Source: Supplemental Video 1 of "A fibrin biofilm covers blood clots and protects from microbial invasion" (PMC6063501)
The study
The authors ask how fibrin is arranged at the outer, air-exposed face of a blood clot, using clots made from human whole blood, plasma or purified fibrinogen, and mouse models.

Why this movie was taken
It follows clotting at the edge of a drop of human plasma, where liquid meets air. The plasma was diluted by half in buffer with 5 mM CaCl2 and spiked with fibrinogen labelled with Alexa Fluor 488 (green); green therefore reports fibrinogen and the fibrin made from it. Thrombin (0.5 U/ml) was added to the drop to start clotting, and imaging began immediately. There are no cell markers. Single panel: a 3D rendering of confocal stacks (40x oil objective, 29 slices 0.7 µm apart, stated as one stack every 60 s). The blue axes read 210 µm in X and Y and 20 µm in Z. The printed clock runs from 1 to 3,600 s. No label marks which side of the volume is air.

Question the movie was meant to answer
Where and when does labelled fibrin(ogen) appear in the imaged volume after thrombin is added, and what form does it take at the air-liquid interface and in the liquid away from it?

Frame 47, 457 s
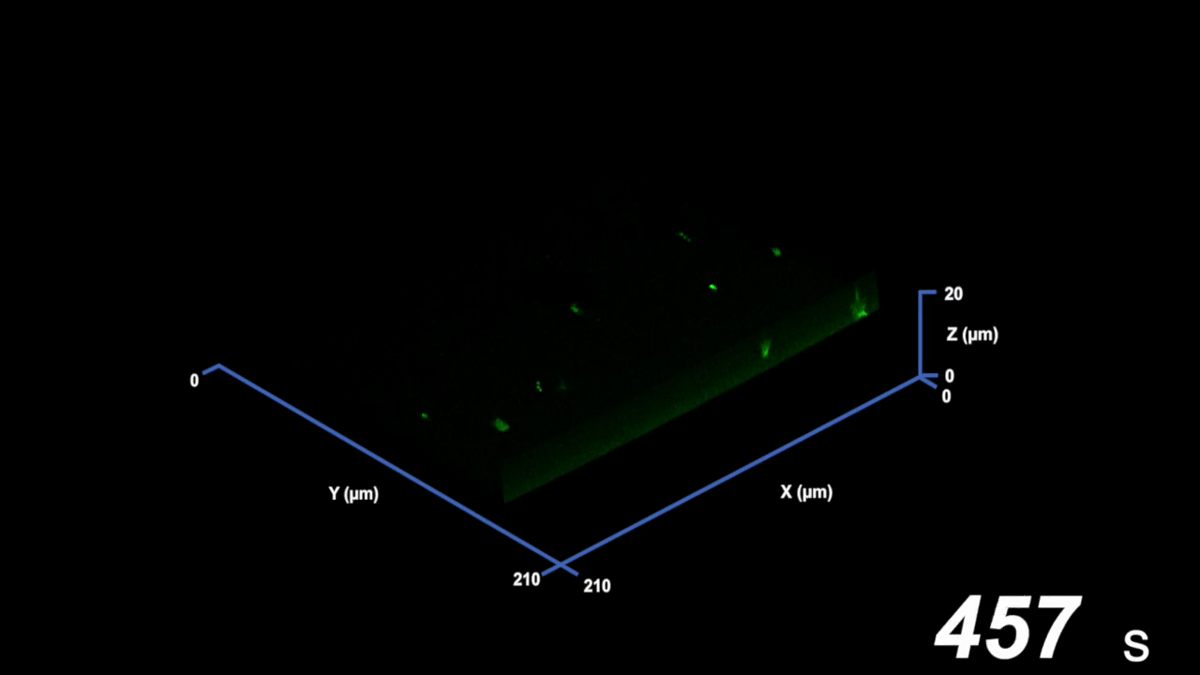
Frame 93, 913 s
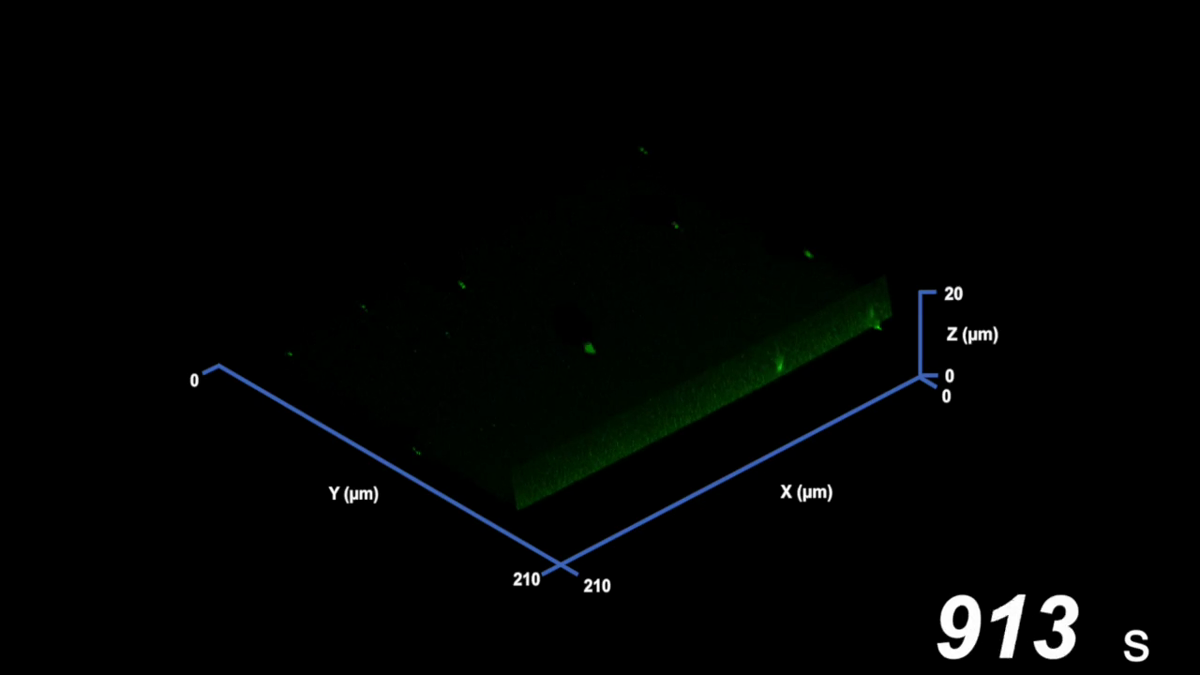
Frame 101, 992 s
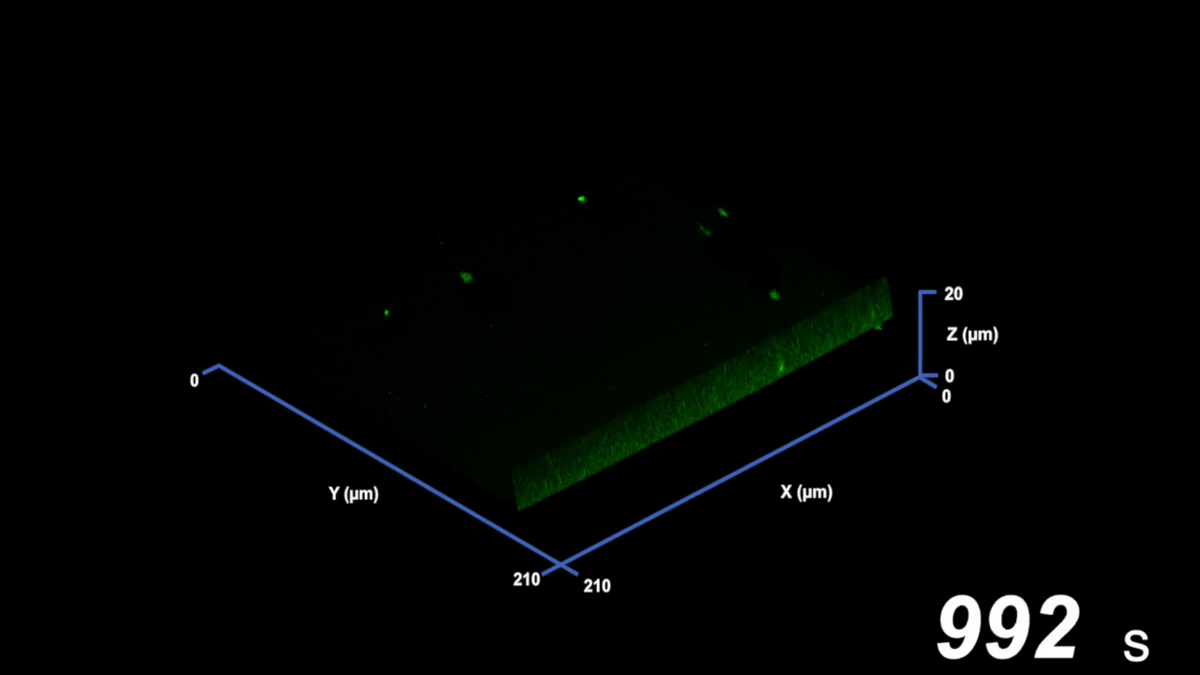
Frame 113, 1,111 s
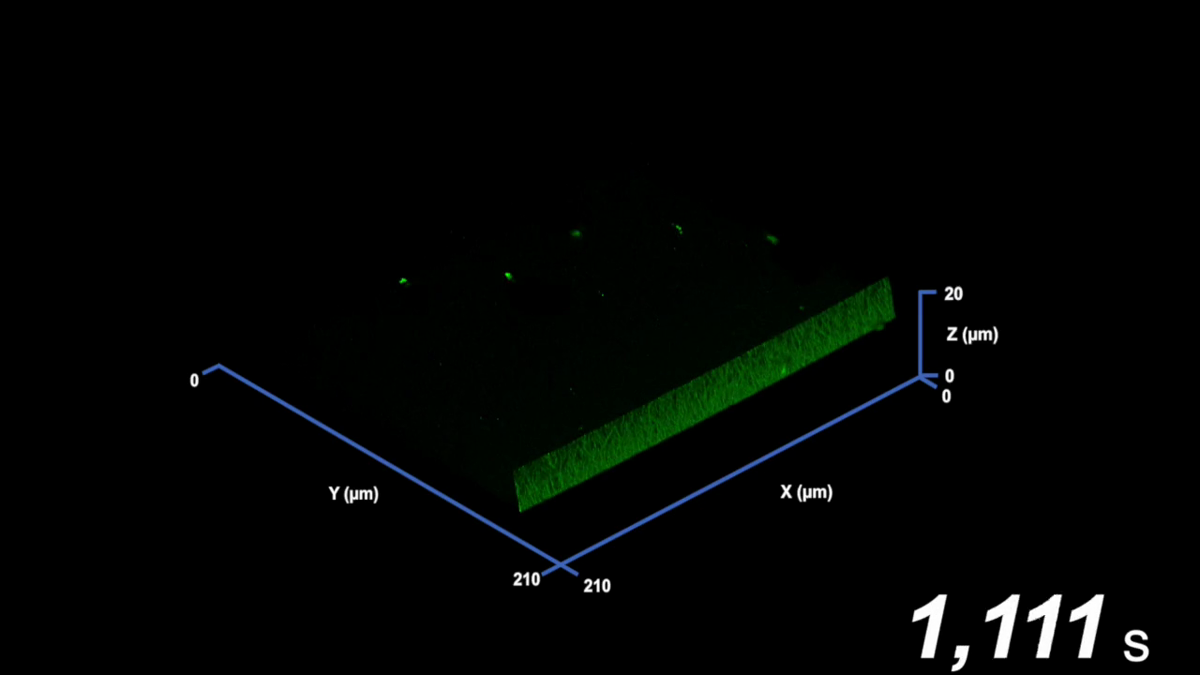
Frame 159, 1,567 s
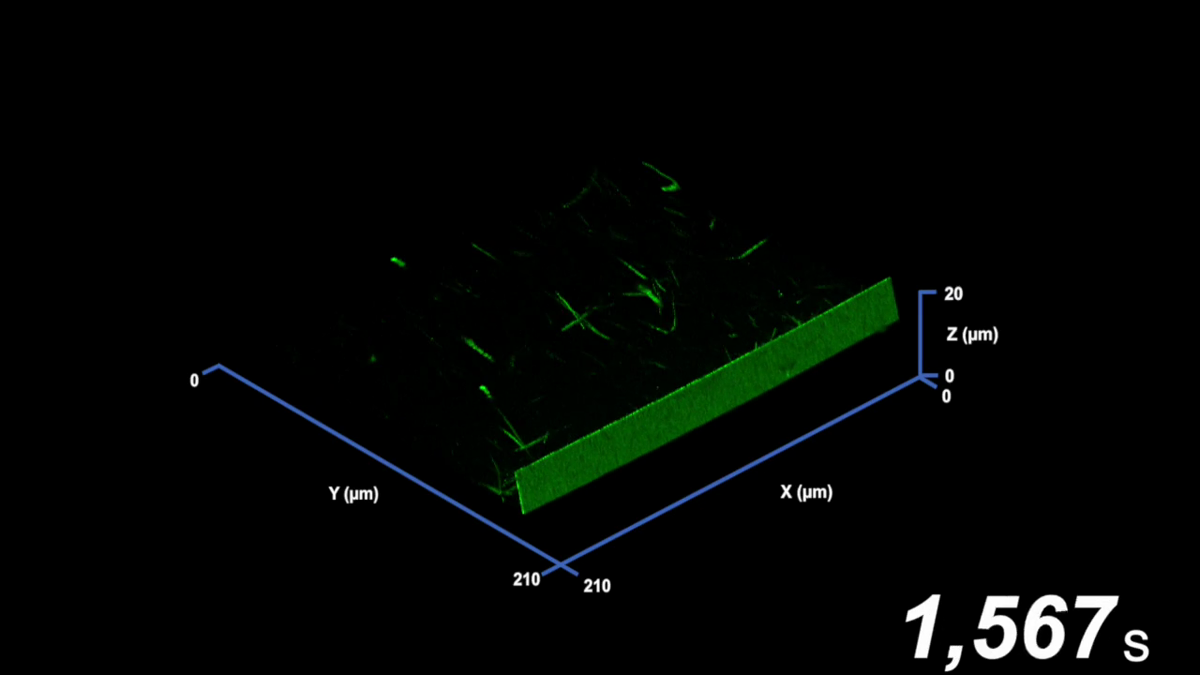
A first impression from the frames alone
A continuous fibrin(ogen) sheet forms at the probable air boundary roughly 1,000 s before separate fibres appear in the liquid. Seen: a faint band at one boundary spans X by about 139 s and becomes a bright, nearly continuous film by about 1,320–1,389 s. The first separate interior fibre appears at about 1,180 s. Both forms then coexist to 3,600 s, with a sharp change in texture between them. Inference: the interface supports a second, film-like form of fibrin that caps the porous network and could act as a skin limiting escape of cells or entry of microbes. The dark side being air is also inferred. The label cannot tell adsorbed fibrinogen from fibrin in the early sheet.

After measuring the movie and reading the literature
Clotting plasma grows a skin before its fibres
In all 3 clotting movies examined, labelled fibrin(ogen) gathered as a continuous skin at the drop's air-facing edge before fibres filled the liquid, which is the main result the source paper already reports.

A clot must end somewhere. In this drop of plasma, labelled fibrin(ogen) gathers along the drop's edge before fibres fill the liquid. I checked this order and then asked whether it is new.

The order is real: with one brightness threshold for edge and interior, the sheet came before the network in 3 of 3 fibre-forming movies. For plasma with thrombin the times were 655 and 1,627 s, for purified fibrinogen 516 and 1,835 s, and for tissue factor 308 and 516 s. The lead is thus long in two and about 200 s in the third.

The reader's 1,000 s depends on the definition. A faint band spans nearly the whole measured edge by 159 s, and the first clear fibre appears at about 1,180 s. But the sheet reaches half its peak rendered brightness only at 1,002-1,072 s, a lead of 110-180 s. Each stack is held for 7-8 frames, so times carry about 70 s of error. The paper's stills of the same sample carry times that do not match the movie clock, so seconds should not be pressed.

Several results limit the reading. With polymerisation blocked by GPRP, plasma still forms a late sheet without fibres; this partly meets the reader's own refutation test. Purified fibrinogen alone gives a weak sheet, and plasma without thrombin no continuous one. The paper's measurements agree: 3.3 for plasma, 8.4 with GPRP, 20.2 with free polymerisation. Polymerisation strengthens the layer but is not required. Also, rendered brightness falls after 1,340 s while published sheet fluorescence rises to about 3,520 s, so the rendered plateau is not the end of growth.

What is seen is the order and the sheet. Untested in this movie are the identity of the early band, the polymerisation step and any barrier role. The best explanation is adsorption at the air-liquid interface followed by fibrin build-up. The paper supplies the missing tests: the imaged place, loss of the film under oil, jelly or surfactant, its composition, and cell retention and delayed bacteria.

The finding is therefore the source paper's central claim. The text gives the order and cites this movie; Figure 3A and Supplemental Figures 4 and 5 show it. A possible two-rate rise appears in 1 of 3 movies only and is not evident in the published curve. The observation is sound in order, uncertain in seconds, and already in print.

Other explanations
1. Only adsorbed fibrinogen. About 5% for the whole film; about 65% for the band before 900 s (untested). For: purified fibrinogen alone gives a weak band (face peak 28). Against: plasma without thrombin shows no continuous bright sheet and reaches fluorescence 3.3 against 20.2.
2. Rendering or optical edge artefact. Under 3%. For: fixed projection, possible saturation, no raw stacks, and a rendered plateau that disagrees with the paper's curve. Against: no sheet at the edge under oil or with Tween-20; film seen by SEM and in a single slice; it can be peeled.
3. Deposition at the glass contact line. Under 5%. For: one Z side is brighter early in 4 of 4 movies measured (Videos 1, 2, 6, 9). Against: the sheet spans the imaged depth, and removing air removes it.
4. Drop spreading or evaporation concentrating protein at the rim. About 15% as a contributor. For: the edge moves in Video 1 before 900 s and also in Videos 3, 6, 8 and 9, but hardly in Video 2. Against: Video 2 still forms a sheet with an almost still edge; in Video 1 the steep rise follows most of the movement.
5. Earlier visibility only because protein is concentrated in a plane. Cannot be excluded for the lead time; it does not affect the existence of the sheet.

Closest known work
Nearest is PMC6063501 (source paper, opened): the same movie, order and functional inference, with the proposed GPRP, thrombin-free, oil, antibody, SEM and bacterial tests already done. Left as new: only the lead time in seconds, and that on rendered pixels with an uncertain clock.
PMC10503960 (opened, passages only): fibrin films on clots around hydroxyapatite implants; treats the film as known and attributes it to clotting shrinkage; no air-interface time course in the passages read.
PMC6063499 (tried, not available): JCI commentary on these films.
PMC8260279 (search listing only): fibrinogen and soluble fibrin on solid surfaces by AFM.

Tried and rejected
Two-phase growth as a general rule: seen in 1 of 3 movies and not evident in the published mean curve. Fibrils merging into the film: texture visible at 992-1,131 s, but Z blur, projection and compression could give it. Growth from one Z side: gradient in 4 of 4 movies measured, but a sloping drop edge or depth loss is not excluded. Late dimming of the face: bleaching, opacity and saturation not separable, and it contradicts the published rise. Comparing brightness between movies: rejected, display gain unknown. Automatic counts of elongated objects: rejected, they count drifting specks early and fail when fibres merge.

